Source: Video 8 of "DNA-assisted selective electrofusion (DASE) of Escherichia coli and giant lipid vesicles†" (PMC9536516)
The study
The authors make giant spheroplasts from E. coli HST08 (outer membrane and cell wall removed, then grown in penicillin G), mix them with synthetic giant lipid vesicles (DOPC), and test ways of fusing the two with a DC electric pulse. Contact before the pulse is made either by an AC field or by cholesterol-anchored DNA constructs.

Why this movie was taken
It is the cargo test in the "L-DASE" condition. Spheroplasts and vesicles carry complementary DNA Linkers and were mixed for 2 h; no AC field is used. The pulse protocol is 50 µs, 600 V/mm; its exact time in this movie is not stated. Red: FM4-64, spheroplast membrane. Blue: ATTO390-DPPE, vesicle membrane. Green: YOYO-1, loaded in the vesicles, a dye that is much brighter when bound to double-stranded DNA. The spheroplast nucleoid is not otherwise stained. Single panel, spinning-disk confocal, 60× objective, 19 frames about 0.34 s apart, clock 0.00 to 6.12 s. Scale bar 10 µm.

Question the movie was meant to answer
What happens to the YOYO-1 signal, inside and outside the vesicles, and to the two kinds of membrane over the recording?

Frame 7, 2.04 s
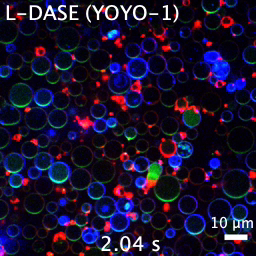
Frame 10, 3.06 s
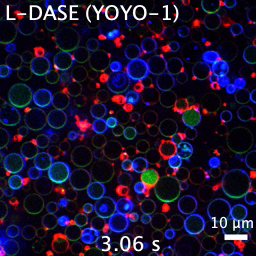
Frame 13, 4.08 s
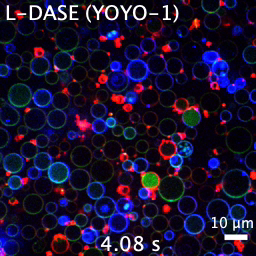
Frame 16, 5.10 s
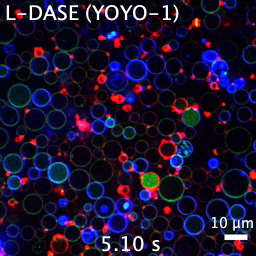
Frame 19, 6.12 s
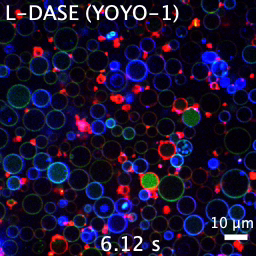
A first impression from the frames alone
Filling is too fast and even for diffusing chromosome, pointing to small nucleic acids or flow. Seen: within one 0.34 s interval the second vesicle goes from dark to almost evenly filled across several micrometres, with its ATTO390-DPPE rim kept. The bright hybrid starts with a brighter band on the spheroplast side and is nearly even by frames 9-10. No nucleoid-like body appears in either. Established: diffusion across such a lumen in this time needs a coefficient of order several µm²/s or more, typical of small nucleic acids and far above whole bacterial chromosomes. Inference: the partner may be mainly tRNA, other short RNA, fragments or Linker DNA, unless electrophoresis or fusion-driven flow did the mixing. YOYO-1 filling would then not report chromosome transfer.

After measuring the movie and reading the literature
Dye-lit vesicle fills too evenly to prove chromosome delivery
Right after the electric pulse one dye-loaded vesicle lit up evenly within a third of a second, without changing size or visibly mixing its membrane; this shows that nucleic acid met the dye, but whether it was small RNA, DNA fragments or a bacterial chromosome was not tested.

The tests that would decide this are missing: nuclease treatment, a labelled nucleoid protein, FRAP or FCS, depth-resolved fast imaging and a pulse without spheroplasts. Nothing here identifies what YOYO-1 bound.

What is seen concerns two vesicles in one movie. One, under the red cluster, goes from dark (0.5) to 65 within one sampling interval and is even at once, near/far 0.99 ± 0.05. Its size and both membrane colours do not change measurably across that step. It then gains 14% more, and at frame 10 its far side is slightly brighter (0.91 ± 0.04). The bright hybrid starts with a band and evens out by frames 9-10, while rounding from aspect ratio 1.70 to 1.02 and mixing membranes. Neither shows a compact green body.

For the hybrid, flow is enough, and no molecular size follows. For the other vesicle, diffusion alone from one pole would need about 30-50 µm²/s, too fast for a megabase chromosome. A jet during the pulse would evade this argument. Small nucleic acid is my leading reading at about 40%, not a result.

Comparisons are mixed. SYTO41 stays uneven for seconds in 2 of 3 measured movies and in Fig. S5. In the third, L-DASE s003, the signal reaches the vesicle end in one interval (29 to 207), though nearly half the pixels saturate. SYTO41 also fills the spheroplast before fusion in Fig. 6. The linker-free NSE hybrid fills in two steps, patch then whole: Linkers are not required, and filling is not always immediate.

I first counted several vesicles as filling without a bacterial neighbour. A census cuts this to 1 of 8, against 6 of 21 with red beside them. These numbers cannot separate uptake through pores from unseen contact, and the dim filled lumens were bluer beforehand, which suggests some out-of-focus light.

The source paper plots the bright hybrid (Fig. S7) and attributes the rise to the nucleoid. I found no mention of the second vesicle or of RNA. A related dye is stated to report helical RNA or DNA, and freed B. subtilis chromosomes take minutes to reach full size. What remains new is one vesicle and a caution: YOYO-1 brightening shows nucleic acid meeting dye, while chromosome delivery is neither shown nor excluded.

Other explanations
1. Flow of bulk cytoplasm, chromosome included. Bright hybrid 65%: rounding and membrane mixing coincide. Second vesicle 25%: no size or membrane change, but a jet during the pulse would leave no trace at 0.34 s sampling.

2. Already expanded chromosome or several copies. Second vesicle 15%, hybrid 30% (overlaps with flow). For: Fig. 6 before fusion, s003. Against: s005, s007, Fig. S5.

3. Linker DNA. Not required: the linker-free NSE hybrid fills (1 of 1). May contribute to L-DASE lumens, and is a plausible cause of the green rims (inference). 10% for the second vesicle.

4. Uptake through pulse pores without fusion. Rests on 1 of 8 vesicles without a red neighbour filling; out-of-plane contact not excluded. The census does not show that filling is independent of red neighbours, nor that it depends on them (1/8 against 6/21, small numbers). It overlaps with the small-nucleic-acid reading.

5. Out-of-focus rim light or display. Second vesicle under 10%: lumen 74 exceeds rim 65, and its blue lumen is low (12.9). Dim filled vesicles: about 35%, because they are bluer inside (median 36 against 23).

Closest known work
Nearest opened: PMC9536516 (source). Same YOYO-1 rise after fusion, attributed to the nucleoid. Left as new: one further vesicle, even at once and without visible membrane mixing, and the doubt this casts on the attribution.

PMC5861730 (opened): YO-PRO-1 and propidium light up on helical RNA or DNA. Same dye ambiguity; mammalian cells, related dye, no fusion.

PMC11873781 (opened in passages): freed B. subtilis chromosomes expand rapidly, reach stable size within minutes (about 80 µm³), and expand little on osmotic lysis. Time scale only.

PMC11205073 (opened in passages): review of E. coli DNA compaction; cites isolated-nucleoid papers that I did not open.

Seen in search only: PMC4167692, PMC5910485.

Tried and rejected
Dropped from my first version: "several isolated vesicles fill". The census gives 1 of 8 without a red neighbour. Replaced: s007 profile, whose circle fit was at its search limit. Added against me: s003 fast SYTO41 arrival (area and mask change with frame, frame 19 mask lost the object, so only frames 6-7 are used). Saturation as the cause of evenness in the main movie: rejected (1% or less). Whole-image scaling jump: rejected, hand-picked dark vesicles stay at 2.7-5.8. Linkers as a necessary partner: rejected by NSE. The first reader's D of several µm²/s: too low for pole release, and not applicable to the hybrid. NSE core CV 0.13-0.19 was too noisy to grade evenness. Literature searches gave no direct match.

